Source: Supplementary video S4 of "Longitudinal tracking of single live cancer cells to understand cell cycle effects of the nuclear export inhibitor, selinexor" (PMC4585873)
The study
The authors follow individual human HT1080 fibrosarcoma cells by long time-lapse microscopy to relate cell cycle stage to each cell's response and fate after drug treatment. Well-known cell cycle drugs are filmed as reference standards.

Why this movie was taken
It is one of the reference movies used to check the cell cycle sensors. Cells are treated with 250 ng/ml aphidicolin, a DNA polymerase inhibitor. They stably express FUCCI: the red probe (mKO2-hCdt1) marks G1-phase, red and green together (yellow) mark early S-phase, and the green probe (mAG-hGeminin) marks later S-phase, G2 and mitosis until anaphase. Single panel, fluorescence over phase-contrast; the cell of interest is at the centre and was in G1 when treated. The printed clock runs from 0 h to 41 h. The supplement gives 5 min between images, but about half the frames in the file are repeats, so the real step may be nearer 10 min. No scale is stated.

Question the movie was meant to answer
How do the FUCCI colours and the behaviour of the central cell change, if at all, during aphidicolin treatment, and when?

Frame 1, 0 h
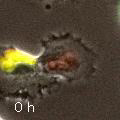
The central HT1080 cell is in G1, with its licensing machinery available and DNA synthesis not yet begun. Its nucleus carries mKO2-hCdt1 with no clear mAG-hGeminin, which fits the two opposing ubiquitin ligases that FUCCI reads. In G1, APC/C-Cdh1 destroys geminin while the Cdt1 probe accumulates. At S-phase entry APC/C-Cdh1 shuts off, so geminin builds up, and SCF-Skp2 then removes the Cdt1 probe, leaving a short overlap in early S.

The Cdt1 signal is modest, so the cell may be fairly early in G1, although expression level could also explain this. The cell is flat and well spread, with a broad, ruffled margin on the side away from its neighbour, so it is adherent and probably motile. The adjoining cell holds both probes strongly, as expected for early S. The cell below shows only cytoplasm, with no probe clearly above background beyond the glow of that bright nucleus, so its stage cannot be read.

Aphidicolin blocks the replicative polymerases alpha, delta and epsilon, and in other cells stalled forks activate ATR-Chk1 and prevent mitosis. G1 itself needs none of these polymerases. The experiment therefore asks whether this cell still commits to S, how far the probes switch once synthesis is obstructed, and whether it ever divides.

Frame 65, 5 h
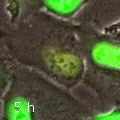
The central cell has left G1 despite aphidicolin. Its nucleus holds mKO2-hCdt1 alone, still strengthening, until about 3 h; geminin probe then appears and rises until both overlap at 5 h, the early-S state. APC/C-Cdh1 has therefore probably been shut off, through cyclin E-CDK2 and Emi1, which need no DNA polymerase. The balance leans toward geminin only because geminin has risen: the Cdt1 signal is still about as strong as at 2 h, so its removal has not visibly begun. In other work this removal depends on SCF-Skp2, so the probe can switch without much DNA being copied. FUCCI here reports commitment to S, not the amount of synthesis.

Such prompt entry weakens my suggestion of early G1; the modest Cdt1 signal more likely reflects expression level. The cell stays attached and spread, with nucleoli excluding probe, though one end of its nucleus is briefly rimmed and brighter at 2–3 h, probably a fold or thickened lobe. Its changing set of neighbours shows that cells are still migrating. Those neighbours are mostly strongly geminin-positive, consistent with S or G2, and none is visibly rounded for mitosis.

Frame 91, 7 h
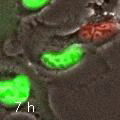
The central cell has nearly completed the FUCCI switch with its polymerases inhibited: mKO2-hCdt1 fades from about 5.5 h while mAG-hGeminin keeps climbing, and by the end of this interval, in the eighth hour, only roughly a tenth of the Cdt1 signal is left, so the nucleus reads almost as geminin probe alone. APC/C-Cdh1 therefore stays off, and CDK-driven SCF-Skp2 has probably removed the Cdt1 probe. The original FUCCI fragment, hCdt1(30/120), answers to SCF-Skp2 and lacks the PCNA-binding degron of later versions (PMC10958192), which would explain why its loss need not follow fork progress. The overlap of both probes lasts about 4 h, against about 1.5 h in the study's untreated cell, a comparison of single cells that hints at a slowed switch. The "later S/G2" reading should not be taken as replicated DNA; the cell is more likely held in early S with stalled forks.

The nucleus bends from oval to a crescent around the granular perinuclear cytoplasm, its convex side against the cell margin beside newly cleared substrate, probably from cytoskeletal forces during migration. Nucleoli persist and nothing rounds up, so there is no sign of mitosis. A Cdt1-only neighbour moves alongside, showing that not every cell has left G1; whether it is delayed or newly divided cannot be told.

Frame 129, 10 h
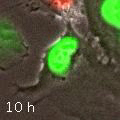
The central cell holds in the geminin-only state. The last trace of Cdt1 probe is gone by 8 h and none returns, and there is no mitotic rounding, so APC/C-Cdh1 evidently remains off. mAG-hGeminin is at least maintained and looks brighter by 10 h, which fits continued synthesis without degradation, although display saturation prevents a firm estimate. Three hours is too short to show arrest, since an untreated cell could also still be in S or G2. At 250 ng/ml (about 0.7 µM), aphidicolin may slow forks rather than stop them completely: in other cells 0.4 µM counts as a mild, slowing dose and 4 µM as a stopping one (PMC9226383). My "stalled in early S" should therefore read as slow or stalled S.

The cytoskeleton stays active. The nucleus folds into a deep notch, partly reopens, then notches again, and its concave side swings by roughly a quarter turn. The notch keeps facing the thicker perinuclear cytoplasm, probably the centrosome region, while the convex side lies near a cell edge, suggesting repolarization during migration. The nearby Cdt1-positive cell, apparently the same one, keeps its Cdt1 probe, but granular, phase-bright material now clings to it, so it may be unhealthy rather than simply waiting in G1.

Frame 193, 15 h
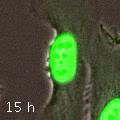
The central cell stays locked in the geminin-only state. mAG-hGeminin remains strong and uniform and no Cdt1 probe returns, so APC/C-Cdh1 evidently stays off. The cell has now carried geminin probe for about 12 h without mitotic rounding. The study's untreated HT1080 cell needs only about 10 h from geminin appearance to anaphase, so this cell is already running late by that single comparison. Delay is increasingly likely, probably through ATR-Chk1 restraint of CDK1.

The nucleus remains deeply notched to about 12 h, then unfolds by 15 h into a smooth rod along the cell's edge. Its projected area grows by about half between 10 and 15 h. Growth without division would do this, but so would flattening as the cell stretches. Visible nucleoli argue against prophase.

Nearby, a rounded, phase-bright cell carries Cdt1 probe at 12 h, and another, possibly the same one, shows mixed signal near 15 h. Mitotic cells should lack Cdt1 probe, so these may be dying or loosely attached.

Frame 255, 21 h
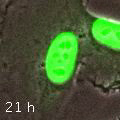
The central cell is now most likely in a prolonged S-phase arrest or severe delay. It has held mAG-hGeminin for about 18 h without Cdt1 probe returning or mitotic rounding, longer than the roughly 15 h that the study's untreated HT1080 cell takes from one division to the next. The nucleoli keep much the same arrangement from 15 to 21 h. Mitosis would dismantle them, so this argues against a division missed between frames. ATR-Chk1 restraint of CDK1 remains the probable brake, but FUCCI cannot separate blocked S from G2.

Arrest does not immobilise the cell. Its margin moves out from one side of the nucleus by 16 h, and from 17 h the nucleus sits against a smooth free edge on the opposite side, with broad cytoplasm behind it, consistent with repolarization. A neighbour, probably the owner of the advancing ruffled edge, closes that gap by 20–21 h and is also geminin-only. The nucleus remains a large, unfolded oval, and its projected area is nearly a fifth larger than at 15 h, through growth or flattening.

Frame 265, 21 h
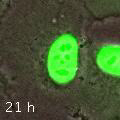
The central cell stays in the same arrested or severely delayed state. In just under an hour it keeps mAG-hGeminin, regains no Cdt1 probe, and holds its nucleoli in the same arrangement, so APC/C-Cdh1 remains off and there is no approach to mitosis.

The geminin-only neighbour migrates past it. Its ruffled front advances over open substrate beside the central cell, while its nucleus follows steadily in the same direction, staying close behind a smooth rear edge. The shared direction supports my guess that this cell owns the ruffled front. Nucleus at the back and lamella ahead suggests mesenchymal crawling, with actin polymerization in front and actomyosin retraction behind, which geminin-probe status evidently does not prevent. Another cell's margin then enters the substrate it vacated.

The central nucleus straightens slightly along the side facing this neighbour, probably through contact or changing tension. Its projected area dips by only a few percent, small beside the increase since 15 h, so this is a change of shape rather than a reversal of that enlargement.

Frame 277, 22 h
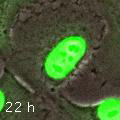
The central cell is still held before mitosis: about 19 h after mAG-hGeminin appeared, it shows no Cdt1 probe and no rounding, so APC/C-Cdh1 evidently remains off. What changes is its mechanics. The nucleus turns steadily from upright to oblique over roughly an hour. Its nucleoli keep their relative arrangement and turn with it, so the nucleus rotates largely as one body, probably through forces passed from actin and microtubules via LINC complexes.

The turn accompanies the departure of the geminin-only neighbour, whose smooth rear edge, with the nucleus just inside it, sweeps past and bares the substrate between the two cells. This supports the crawling I inferred earlier. The central cell's newly exposed margin lies close along its nucleus, while a broad ruffled lamella spreads on the far side, so it appears polarized away from the gap. Loss of contact may have shifted the tension, but its own migration could also explain the rotation. A blunt protrusion at the gap's border, of uncertain ownership, appears and is gone by 22 h.

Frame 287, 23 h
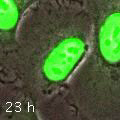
The central cell remains held before mitosis. After about 20 h of mAG-hGeminin it still shows no Cdt1 probe and no rounding, and its nucleoli keep their arrangement, so APC/C-Cdh1 evidently stays off. The block still leaves its motility machinery working.

The cell is sharpening its front-rear polarity. Its ruffled lamella narrows as one flank draws in, while the granular margin beside the nucleus becomes a smooth, taut edge by 23 h, probably through actomyosin contraction at the rear. The adjacent nuclear side flattens against this edge, which suggests compression, and the nucleus stays oblique, so the earlier rotation has largely stopped.

Two geminin-only neighbours come alongside the lamella as those near the rear fall away, and another cell's cytoplasm covers much of the vacated substrate. Because the view appears centred on this cell, its own advance may explain part of the neighbour "departure" I described earlier. Geminin-only neighbours fit a shared S-phase delay, but they are too few to establish one.

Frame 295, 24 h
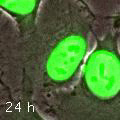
The central cell remains held before mitosis, about 21 h after mAG-hGeminin appeared: no Cdt1 probe returns, it does not round, and its nucleoli keep their arrangement. APC/C-Cdh1 therefore evidently stays off.

The change is mechanical, at the smooth rear edge. A geminin-only neighbour brings its nucleus alongside this edge within roughly half an hour, then slides on past it. Diffuse probe signal already surrounded that nucleus and lay beyond the edge, so this neighbour probably owns the cytoplasm I saw covering the vacated substrate. As the nuclei close in, the border becomes a straight, phase-bright ridge, probably thickened, crowded cell margin, although phase halo exaggerates it. The ridge then becomes irregular, with a lobe at one end and ruffled membrane at the other, suggesting lost tension or new protrusion there; which cell supplies the lobe is unclear.

The central nucleus's flattened side becomes more convex, so the compression I inferred has probably eased. The sharpened rear polarity thus looks transient. The neighbour's intact nucleoli also argue against mitotic entry there.

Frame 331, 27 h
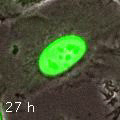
The central cell remains held before mitosis, now about 24 h after mAG-hGeminin appeared. It shows no Cdt1 probe and no rounding, and its nucleoli keep broadly the same arrangement, so APC/C-Cdh1 evidently stays off. So long a hold makes slow but normal progression unlikely, though an S-phase block still cannot be told from G2.

The geminin-only neighbour moves away within about an hour, and the bright ridge between the cells goes with it, which supports crowded margins as its cause. Smooth substrate opens behind the neighbour. The central nucleus narrows briefly near 25 h, then turns from steep to shallow by 27 h, carrying its nucleoli with it. By 26 h its long side lies parallel to a smooth cell edge facing the gap, with broad cytoplasm behind, so cytoskeletal tension along that edge probably orients the nucleus. I called the sharpened edge polarity transient; it is better described as repeatedly rebuilt. Ruffled membrane of uncertain ownership borders the gap by 27 h.

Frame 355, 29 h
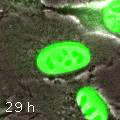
The central cell remains held before mitosis, about 26 h after mAG-hGeminin appeared. It regains no Cdt1 probe and does not round, and its nucleoli persist in much the same arrangement, so APC/C-Cdh1 evidently stays off.

The ruffled membrane of uncertain ownership now has a likely owner: it spreads into a lamella that crosses the gap by 28 h, and a geminin-only nucleus follows it in. This neighbour then pulls up against the central cell, thickening into a phase-bright, compact body with a bright ridge at the contact. Within about an hour it slides past and flattens again, with bare substrate opening behind its rear edge. Its intact nucleus and retained nucleoli argue that this was crowding during migration rather than mitotic rounding. The ridge again appears and fades with the contact.

The central nucleus meanwhile turns from oblique to nearly parallel with the contact edge and lengthens slightly, probably under cytoskeletal tension or contact forces. Another geminin-only neighbour approaches its opposite side, so a shared delay remains plausible but unproven.

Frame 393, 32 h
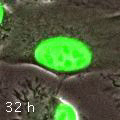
The central cell remains held before mitosis, about 29 h after mAG-hGeminin appeared. It regains no Cdt1 probe, does not round, and keeps its nucleoli in the same arrangement, so APC/C-Cdh1 evidently stays off. Its nucleus now looks slightly longer and broader. Continued growth without division would explain this, but so would flattening, since the cell's cytoplasm is now widely spread on the side away from the neighbour.

That geminin-only neighbour first turns its nucleus nearly parallel to the shared border and spreads cytoplasm along it by 31 h. Then, in well under an hour, it pulls back, its nucleus turning upright against a taut, phase-bright edge as bare substrate opens beside it. Such slow spreading and fast withdrawal suggests loss of adhesion followed by actomyosin-driven recoil. By 32 h the central cell's free margin forms two concave arcs meeting in a point, with a faint strand toward the neighbour, probably a tether under tension. Its nucleus tilts slightly, perhaps in response. Motility thus still outlasts the cycle block.

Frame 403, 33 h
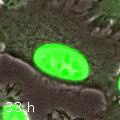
The central cell remains held before mitosis, about 30 h after mAG-hGeminin appeared. It shows no Cdt1 probe and no rounding, and its nucleoli keep their arrangement, so APC/C-Cdh1 evidently stays off.

The strand to the neighbour lets go first, and the central cell's pointed margin relaxes into a smooth curve, which supports my reading that it was under tension. A geminin-only neighbour, probably the same one, then ruffles back into contact and draws its body away with a taut, phase-bright rear edge. A bright bridge again joins the two margins before it breaks, leaving clear substrate between them. Adhesion is thus repeatedly made and pulled apart, probably by protrusion followed by actomyosin contraction.

As contact is lost, the central nucleus tilts from nearly parallel to oblique, its nucleoli turning with it, and stays aligned with the free edge. This again suggests that cortical tension helps orient it, though the cell's own migration could contribute. Another geminin-only neighbour closes in near one tip of the nucleus.

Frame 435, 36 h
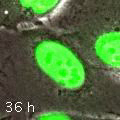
The central cell remains held before mitosis, about 33 h after mAG-hGeminin appeared: no Cdt1 probe returns, it does not round, and its nucleoli stay recognisable, so APC/C-Cdh1 evidently stays off.

The cell now seems to be reversing its polarity, but not in one step. Its long-standing free edge first blurs as thin cytoplasm, its own or a neighbour's lamella, fills the gap. By 34 h the edge is smooth and taut against the nucleus again, with ruffling, faintly geminin-positive cytoplasm beyond it, probably a neighbour's. From 35 h that border moves clear of the nucleus and cytoplasm occupies the formerly tight side. On the opposite side, a ruffling geminin-only neighbour crosses and makes contact. By 35 h that contact parts, briefly baring substrate and leaving the central cell's margin close along its nucleus there. The edge facing the first gap was therefore not a fixed rear, as my earlier notes implied.

The nucleus, slightly shallower at first, turns steeply as this contact parts, its nucleoli moving with it, and ends parallel to the new edge, again consistent with cytoskeletal alignment. Another geminin-only neighbour sends a lamella across the new gap before its nucleus arrives at 36 h, repeating the crawling pattern.

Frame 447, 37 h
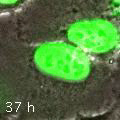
The central cell remains held before mitosis, about 34 h after mAG-hGeminin appeared. It regains no Cdt1 probe, does not round and keeps its nucleoli in order, so APC/C-Cdh1 evidently stays off.

The geminin-only neighbour that had just arrived now crowds against it. As the nuclei close in, a phase-bright ridge forms between them, and their facing sides run nearly parallel, the neighbour's visibly flattened, suggesting mutual compression. Bright granular material then overlies the end of the central nucleus, so the neighbour's margin may be riding over the central cell. The neighbour's nucleoli persist, again favouring migration over mitosis.

The central nucleus swings from steep to shallow, carrying its nucleoli with it. Meanwhile another geminin-only neighbour draws away behind a taut, pointed edge, and the central cell's margin on that side stays close along its nucleus, with broad cytoplasm opposite. This supports the polarity reversal, though contact pressure and cortical tension could each be turning the nucleus.

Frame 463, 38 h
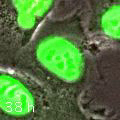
The central cell remains held before mitosis, about 35 h after mAG-hGeminin appeared. It regains no Cdt1 probe, does not round and keeps its nucleoli, so APC/C-Cdh1 evidently stays off.

The crowding ends in a slow squeeze and a quick release. The granular material clears from the central nucleus early, so any overriding by the neighbour was brief. The ridge then tightens into a straight, phase-bright band along both flattened nuclei, before the neighbour slides off quickly near 38 h and the band disappears. A small granular remnant marks the former contact, and smooth substrate opens beside it, probably after adhesions gave way and the margin recoiled. The central nucleus turns slightly steeper and ends broader, tapering at one tip, as expected if compression has eased.

Two more geminin-only nuclei approach from the other side. One bears a rounded lobe on a neck, possibly from migration forces, nuclear abnormality or an overlapping nucleus; no division is seen to explain it.

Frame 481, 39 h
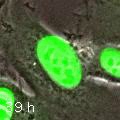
The central cell remains held before mitosis, about 36 h after mAG-hGeminin appeared: no Cdt1 probe returns, it does not round, and its nucleoli keep their arrangement, so APC/C-Cdh1 evidently stays off.

Its neighbours disperse and one new contact forms. The lobed nucleus moves away before its abnormality can be resolved. On the next side, a geminin-only neighbour's nucleus turns upright while their shared border tightens into a straight, phase-bright band, which then loosens into a pale flap of uncertain ownership, again suggesting contact tension released. Late on, another geminin-only neighbour crosses the bare substrate with a taut trailing edge and reaches the central cell.

The central nucleus turns gradually steeper and lengthens, ending parallel to a smooth free edge, probably through cortical tension. The granular cluster stays beside it after the old neighbour has gone, so what I called a contact remnant probably belongs to, or adheres to, the central cell.

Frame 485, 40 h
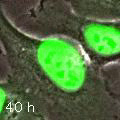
The central cell remains held before mitosis, about 37 h after mAG-hGeminin appeared: it regains no Cdt1 probe, does not round, and its nucleoli keep their arrangement, so APC/C-Cdh1 evidently stays off.

The newly arrived geminin-only neighbour does not stop at contact but crawls on past. A ruffled lamella, probably its own, advances over the bare substrate along the central cell's free edge, and its nucleus follows in the same direction. Its bright trailing margin breaks away from the central cell, and substrate opens behind it.

As the two nuclei close in, the granular cluster between them is squeezed against and partly over the central nucleus, while the border tightens into a phase-bright band. Because the cluster stays with the central nucleus as the neighbour slides by, it more likely belongs to the central cell, perhaps as perinuclear vesicles. The central nucleus broadens at its crowded shoulder and becomes more egg-shaped, probably as contact forces and cortical tension reshape it.

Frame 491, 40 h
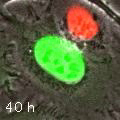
The central cell remains held before mitosis, about 37 h after mAG-hGeminin appeared. It regains no Cdt1 probe and does not round, and its nucleoli turn with the nucleus as it tilts to a shallower angle, so APC/C-Cdh1 evidently stays off.

The new information is in the neighbours. As the geminin-only cell crawls away, the bright contact band disappears promptly, and the margin that hugged the central nucleus spreads outward. Then a cell carrying only mKO2-hCdt1 slides in behind a smooth, taut edge and stops almost nucleus to nucleus. It is in a G1-like state after 40 h of aphidicolin, so the "shared delay" I suggested is not uniform. It may never have left G1, may have divided, or may have left S/G2 without mitosis as APC/C-Cdh1 reactivated. Its nucleus is markedly smaller than the central one, which favours the first two, but its history is unseen.

Granules now lie around both nuclei, so assigning the cluster to the central cell is less secure.

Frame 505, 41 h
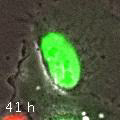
The central cell ends the movie still held before mitosis, about 38 h after mAG-hGeminin appeared. No Cdt1 probe returns, it never rounds up for mitosis, and nucleoli remain visible, so APC/C-Cdh1 evidently stays off. Aphidicolin thus let it leave G1 and complete the FUCCI switch by about 8 h, but no division followed. Slow or stalled replication with ATR-Chk1 restraint remains the likely cause, though FUCCI cannot separate S from G2.

The cell abruptly contracts at the start of this interval: within about five minutes its spread cytoplasm gathers into a dense granular collar with a spiky edge, like retraction fibres, and its nucleus shrinks by about a fifth in projected area. It partly respreads, and its nucleoli persist, so this looks like sudden loss of adhesion or actomyosin contraction, not mitosis.

The Cdt1-only neighbour withdraws, and the bright contact band fades. A second Cdt1-only nucleus appears while the first is still in view, so at least two cells are in a G1-like state. A nucleus with both probes also passes at the edge of view near 41 h, either entering S or regaining Cdt1 probe.

The central nucleus turns steeper and narrows, briefly indenting where its margin becomes a taut, phase-bright edge. A lamella then reaches that edge, with diffuse geminin-probe signal behind it. Bright granules shift along the central nucleus and remain after the neighbour leaves, favouring again a central-cell origin.

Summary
FUCCI reads two opposing ubiquitin ligases. APC/C-Cdh1 destroys the geminin probe in G1, and SCF-Skp2 removes the Cdt1 probe once S-phase begins (PMC10958192). Aphidicolin inhibits DNA polymerases, not this switch directly. The central HT1080 cell carried mKO2-hCdt1 alone until about 3 h, gained mAG-hGeminin from 3–3.5 h, held both at 5 h, and lost its Cdt1 probe between about 5.5 and 8 h. It then stayed geminin-only to 41 h, without mitotic rounding, dividing or regaining Cdt1 probe, and nucleoli stayed visible. APC/C-Cdh1 was therefore probably kept off throughout. In other cells, slow or stalled forks activate ATR-Chk1, which restrains CDK1; that is the likely brake here, though neither forks nor kinases were observed.

The cell remained alive and mechanically active. Its nucleus folded between about 6 and 13 h, opened into a smooth, larger oval, and later rotated repeatedly. Its margins were remodelled as neighbours crawled past, the side bearing the free edge changed around 35 h, and the whole cell contracted abruptly near 41 h before partly respreading.

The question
The sensors switch from Cdt1-only (0–3 h) through overlap (about 3.5–7.5 h) to geminin-only (by 8 h), then do not change again up to 41 h. The cell enters S by FUCCI criteria, never visibly enters mitosis, and keeps migrating. The movie answers this clearly for the central cell: Cdt1 signal is at background from 8 h on, the level seen in geminin-only neighbours. The study's untreated cell, in a separate movie, takes about 10 h from geminin appearance to anaphase and about 15 h between divisions, so a 38 h hold is far outside it, although that control is a single cell. What kind of arrest this is remains only partly answered. FUCCI cannot separate S from G2, saturated display hides later changes in geminin level, and there is no DNA measurement. In other cells 0.4 µM aphidicolin slows replication without blocking mitosis (PMC9226383), so at about 0.7 µM the block here is stronger than mere slowing need produce. The fate after 41 h is unknown.

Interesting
1. The nucleus's projected area is roughly 2.5-fold larger at 21 h than in the first hours, and rises about another quarter by 34–36 h before ending somewhat smaller. Saturation exaggerates the early step, but between 10 and 36 h, at constant saturation, it still more than doubles. The study's CDK1-inhibited cell, also held geminin-only, nearly doubles its nuclear area too, so this may belong to growth without division rather than to aphidicolin; flattening is the alternative. Confocal volume, cell mass and DNA content would test this.

2. At least two neighbours are Cdt1-only at 40–41 h, the first with a nucleus about half the area of the central one, and another nearby nucleus holds both probes. The Cdt1-only cells may never have left G1, may have divided, or may have left S/G2 without mitosis. I am sure of the probe state but not the history. Backward tracking plus EdU and DNA content would distinguish these routes.

3. The overlap of both probes lasts about 4 h here, against about 1.5 h in the untreated cell and 3–3.5 h in the CDK1-inhibited one. Aphidicolin may slow Cdt1-probe removal, or cells may simply vary; with one cell each this is only a lead. Many tracked cells would decide it.

4. The nucleus repeatedly turns, carrying its nucleoli, and often aligns with a taut free edge as contacts form or break. Cortical tension may steer it through LINC complexes. The association is moderately sure, its cause speculative. The untreated cell's nucleus is also notched around its granular perinuclear cytoplasm, so the earlier folding need not be a drug effect. Laser-cutting the edge, blebbistatin or dominant-negative KASH could test the steering.

